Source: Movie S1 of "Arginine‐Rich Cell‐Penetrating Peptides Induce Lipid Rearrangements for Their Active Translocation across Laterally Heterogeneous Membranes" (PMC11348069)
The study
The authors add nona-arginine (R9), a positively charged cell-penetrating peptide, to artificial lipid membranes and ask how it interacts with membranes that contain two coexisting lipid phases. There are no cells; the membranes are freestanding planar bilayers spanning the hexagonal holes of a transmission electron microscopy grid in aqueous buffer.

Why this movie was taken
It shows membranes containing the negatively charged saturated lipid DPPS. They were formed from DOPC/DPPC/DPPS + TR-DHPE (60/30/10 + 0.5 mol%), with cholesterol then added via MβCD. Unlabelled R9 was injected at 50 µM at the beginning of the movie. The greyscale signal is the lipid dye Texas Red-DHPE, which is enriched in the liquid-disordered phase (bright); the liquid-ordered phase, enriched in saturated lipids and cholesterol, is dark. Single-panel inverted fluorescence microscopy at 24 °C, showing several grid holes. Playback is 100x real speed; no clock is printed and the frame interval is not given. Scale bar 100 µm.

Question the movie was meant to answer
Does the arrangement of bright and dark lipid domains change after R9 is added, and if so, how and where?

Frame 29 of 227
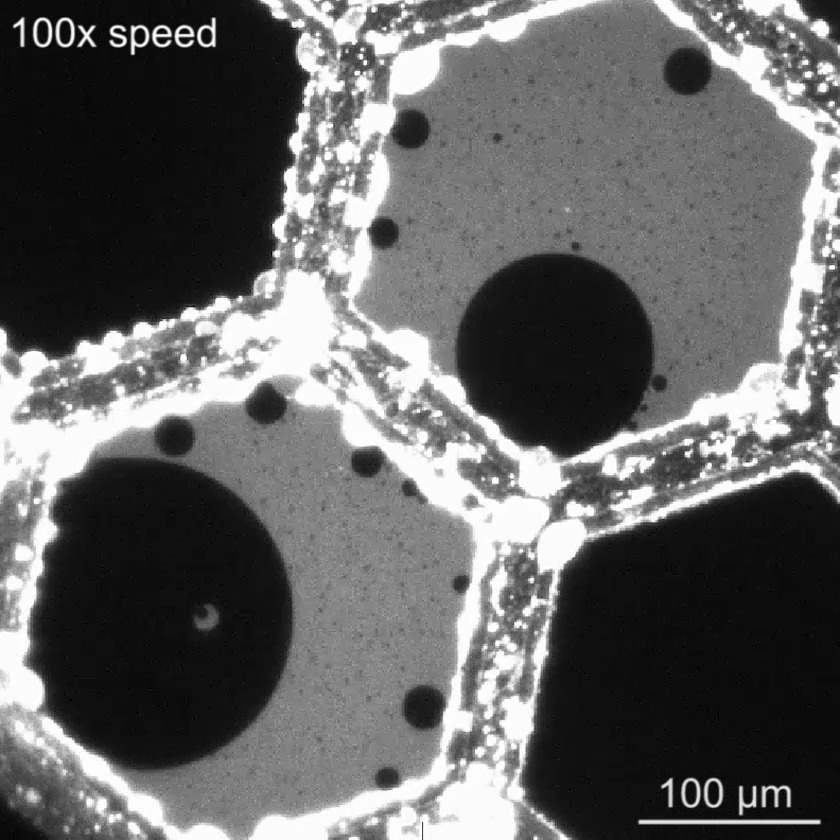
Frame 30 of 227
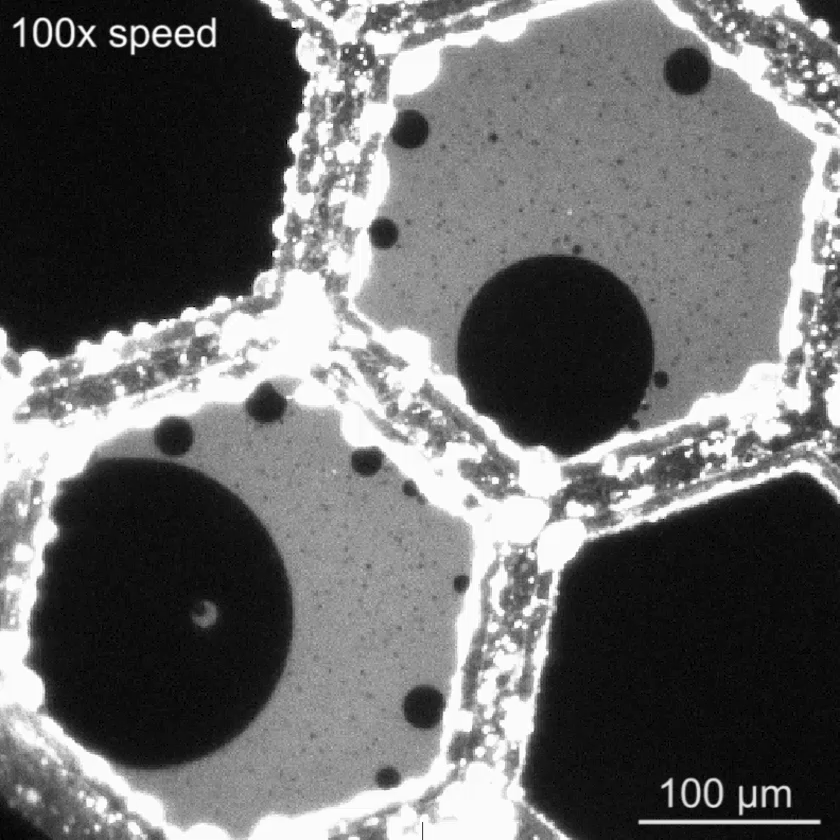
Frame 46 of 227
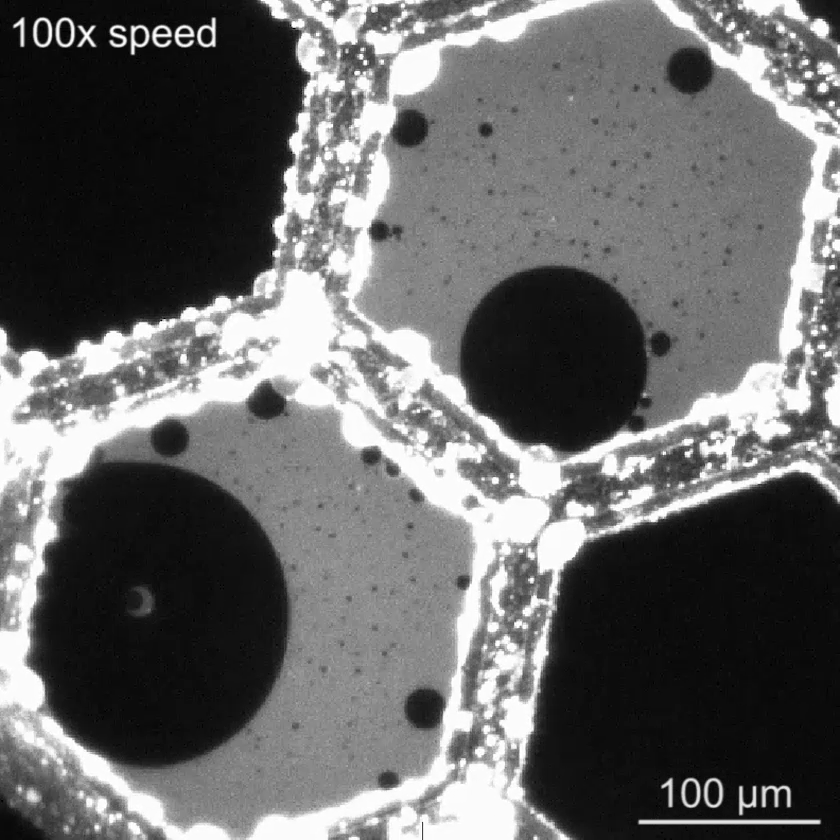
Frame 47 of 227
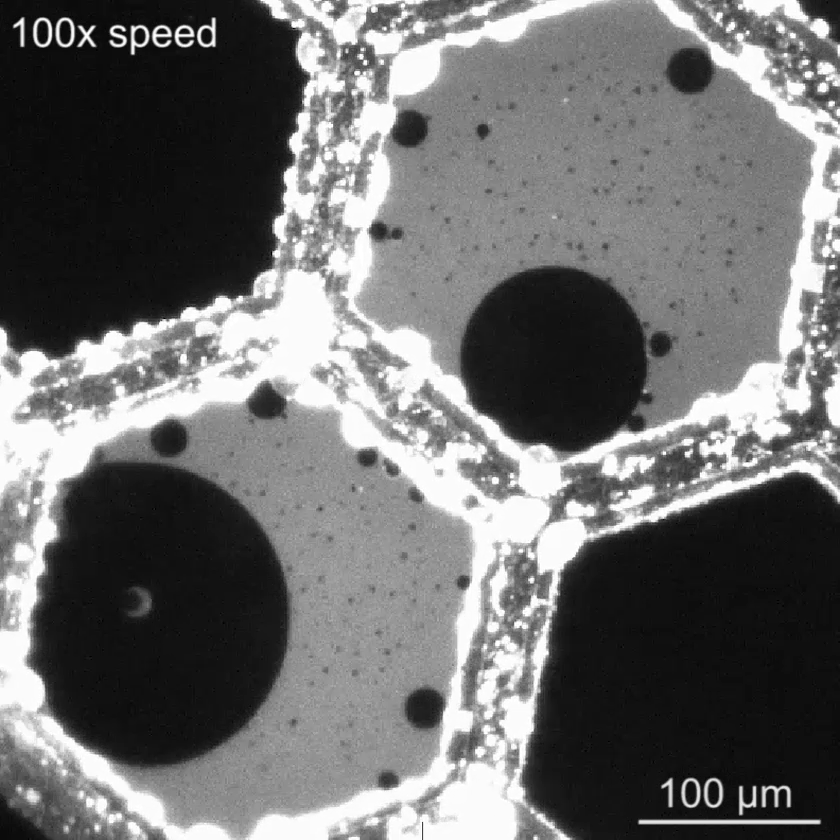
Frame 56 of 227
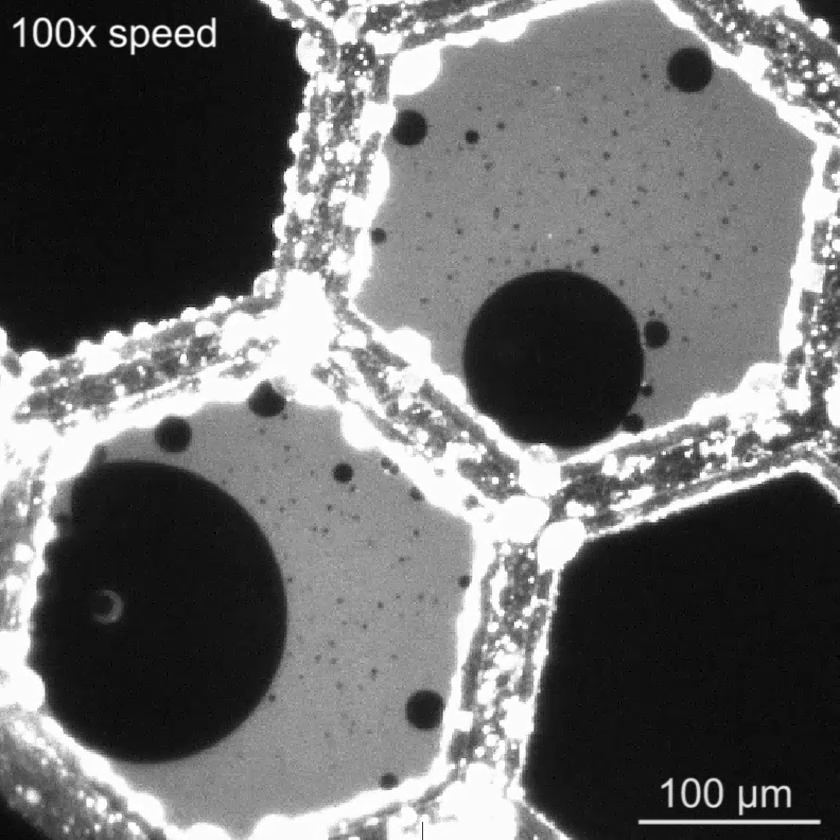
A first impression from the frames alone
Fusion seems to depend on domain origin: late-born satellites stay unfused, original domains merge. Seen: the upper large domain's two satellites stay in contact or near contact to the end without merging, even while growing and sliding. In the lower membrane a remnant of an original rim domain touches both the large domain and a late-born 21 µm satellite at about frame 182. It joins the large domain and the satellite stays separate. A small original rim domain probably also fused near frame 29. Inference: domains may belong to two mutually immiscible ordered types, or carry different amounts of bound peptide. A general kinetic barrier alone would not obviously sort them by origin. Only one or two fusions support this.

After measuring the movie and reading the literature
Peptide-born membrane domains stay unmerged beside original ones
In one movie, three of three large ordered patches that formed after a positively charged peptide was added stayed unmerged against original patches for minutes, while two of three close meetings between original patches ended in merging; why they differ is untested.

What the claim most needs cannot be tested here: there is one movie, no peptide signal, and no scorable contact between two new domains. The one composition test available came out against a visible difference, since old and new domains exclude Texas Red equally at matched size.

The events themselves are real. After R9 is added, fine dark domains appear and some grow into satellites on the edges of the original large domains. In the upper membrane two satellites reach radii of 14 and 15 µm while the large domain shrinks, and neither merges. One has no resolvable disordered film between it and the old domain from frame 41 to the end, about ten minutes; the other keeps a bright film until about frame 150 and then touches. A third, in the lower membrane, also stays separate. So 0 of 3 measured old-new contacts fused, and 0 of about 5 further pairs judged by eye.

Original domains met three times and merged twice. A rim domain reaches the upper large domain at frame 28 and is gone at 29. The lower remnant, tracked from frame 1, joins the large domain at frame 182: the large edge bulges, while the satellite beside it keeps its radius. In the third case two rim domains almost touched and parted. The contrast is weak statistically: P about 0.2 on measured pairs and 0.05 with the others, post hoc.

Growth gives a further hint. New domains grow while larger touching old neighbours shrink, the reverse of ordinary ripening. Not everything fits: one new satellite shrank and vanished, and an old rim domain shrank with no new neighbour in view.

I favour a difference in composition, bound peptide or charge, at about 45%. That labelled R9 concentrates on new domains (Fig S4 legend) fits, but the cause is untested. A general fusion barrier, about 35%, is a serious rival: the remnant hovered for over thirty frames before fusing, and theory predicts that peptides at edges hinder fusion.

The paper reports that new domains form and total ordered area falls, and says new domains eventually dissolve. Its Fig 2b shows the unfused lower satellite without comment. I found no statement of fusion by origin in what I read of it or in seven literature searches.

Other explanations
1. General kinetic barrier (film drainage, elastic or peptide-coated edges) with chance sorting: about 35%. For: the old remnant hovered with a film signal of about 0.3 for over 30 frames before fusing; one old-old pair parted; theory says peptides at edges raise the fusion barrier about 7-12 fold. Against: about 10 min unfused with no resolved film in one satellite, and growth reversed relative to ripening.
2. Size, pinning or geometry: about 10%. For: bright particles sit at the upper-right contact and the upper-bottom satellite rests on the grid. Against: the lower satellite is off the grid with no bright particle seen at its contact, and was already attached at the remnant's radius, though a film was still resolved then.
3. Leaflet mismatch, new domains ordered in one leaflet: about 7%. Against: new domains are as dark as old at matched size.
4. Imaging artefact or focus: about 3%. Drift is small and fusions are visible when they happen.

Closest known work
Nearest opened: PMC8618981 (passages), theory that amphipathic peptides at Lo edges raise the domain-fusion barrier about 7-12 fold. Same: peptide hinders Lo fusion. Differs: calculation, amphipathic peptide, nanoscopic domains, one domain class. Left as new: in a real R9/DPPS membrane, 3 of 3 large peptide-born domains stay unfused and grow beside shrinking originals.
PMC11348069 (source; opened): same membranes; reports birth of new domains and dissolution, no fusion rule by origin.
PMC10608175 (abstract only): follow-up theory; same differences.
PMC2276244 (passages): penetratin on Lo/Ld membranes, curvature and tubulation in Ld; nothing on fusion by origin in the passages read.
PMC8998648, PMC10696066 (abstracts only): planar free-standing bilayers; abstracts do not describe this.
Established knowledge, not tested here: trapped coarsening of curved domains and three-phase coexistence are known in general; the open-access searches did not retrieve those papers, so a close precedent outside the open literature is possible.

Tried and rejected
- New domains looked greyer than old in raised-gain views. Size matching removed this: glare in small domains. At radius about 9 px values scatter both ways (old remnant 0.216; new 0.191 with n=4 frames and 0.251 with n=3), so no consistent difference.
- Pocket discs pressed on old Lo (f20-74 lower; about f112-227 upper) looked like direct Lo-Lo borders. Profiles show a weak bright ridge at f160 (47 against 38 and 29) and almost none at f152 (41 against 38), so a film cannot be excluded.
- The notched rim domain at f23 looked like another old-old fusion; its fitted radius falls, so pinning on an oil droplet is more likely.
- "Only old domains touching new ones shrink": rejected. A free remnant kept 5.1-5.0 µm (f60-140), but the top-right rim domain shrank 13.5 to 10.4 µm with no new neighbour visible.
- New-new fusion: tiny domains touch the upper-right satellite at f45-66, too small to score.

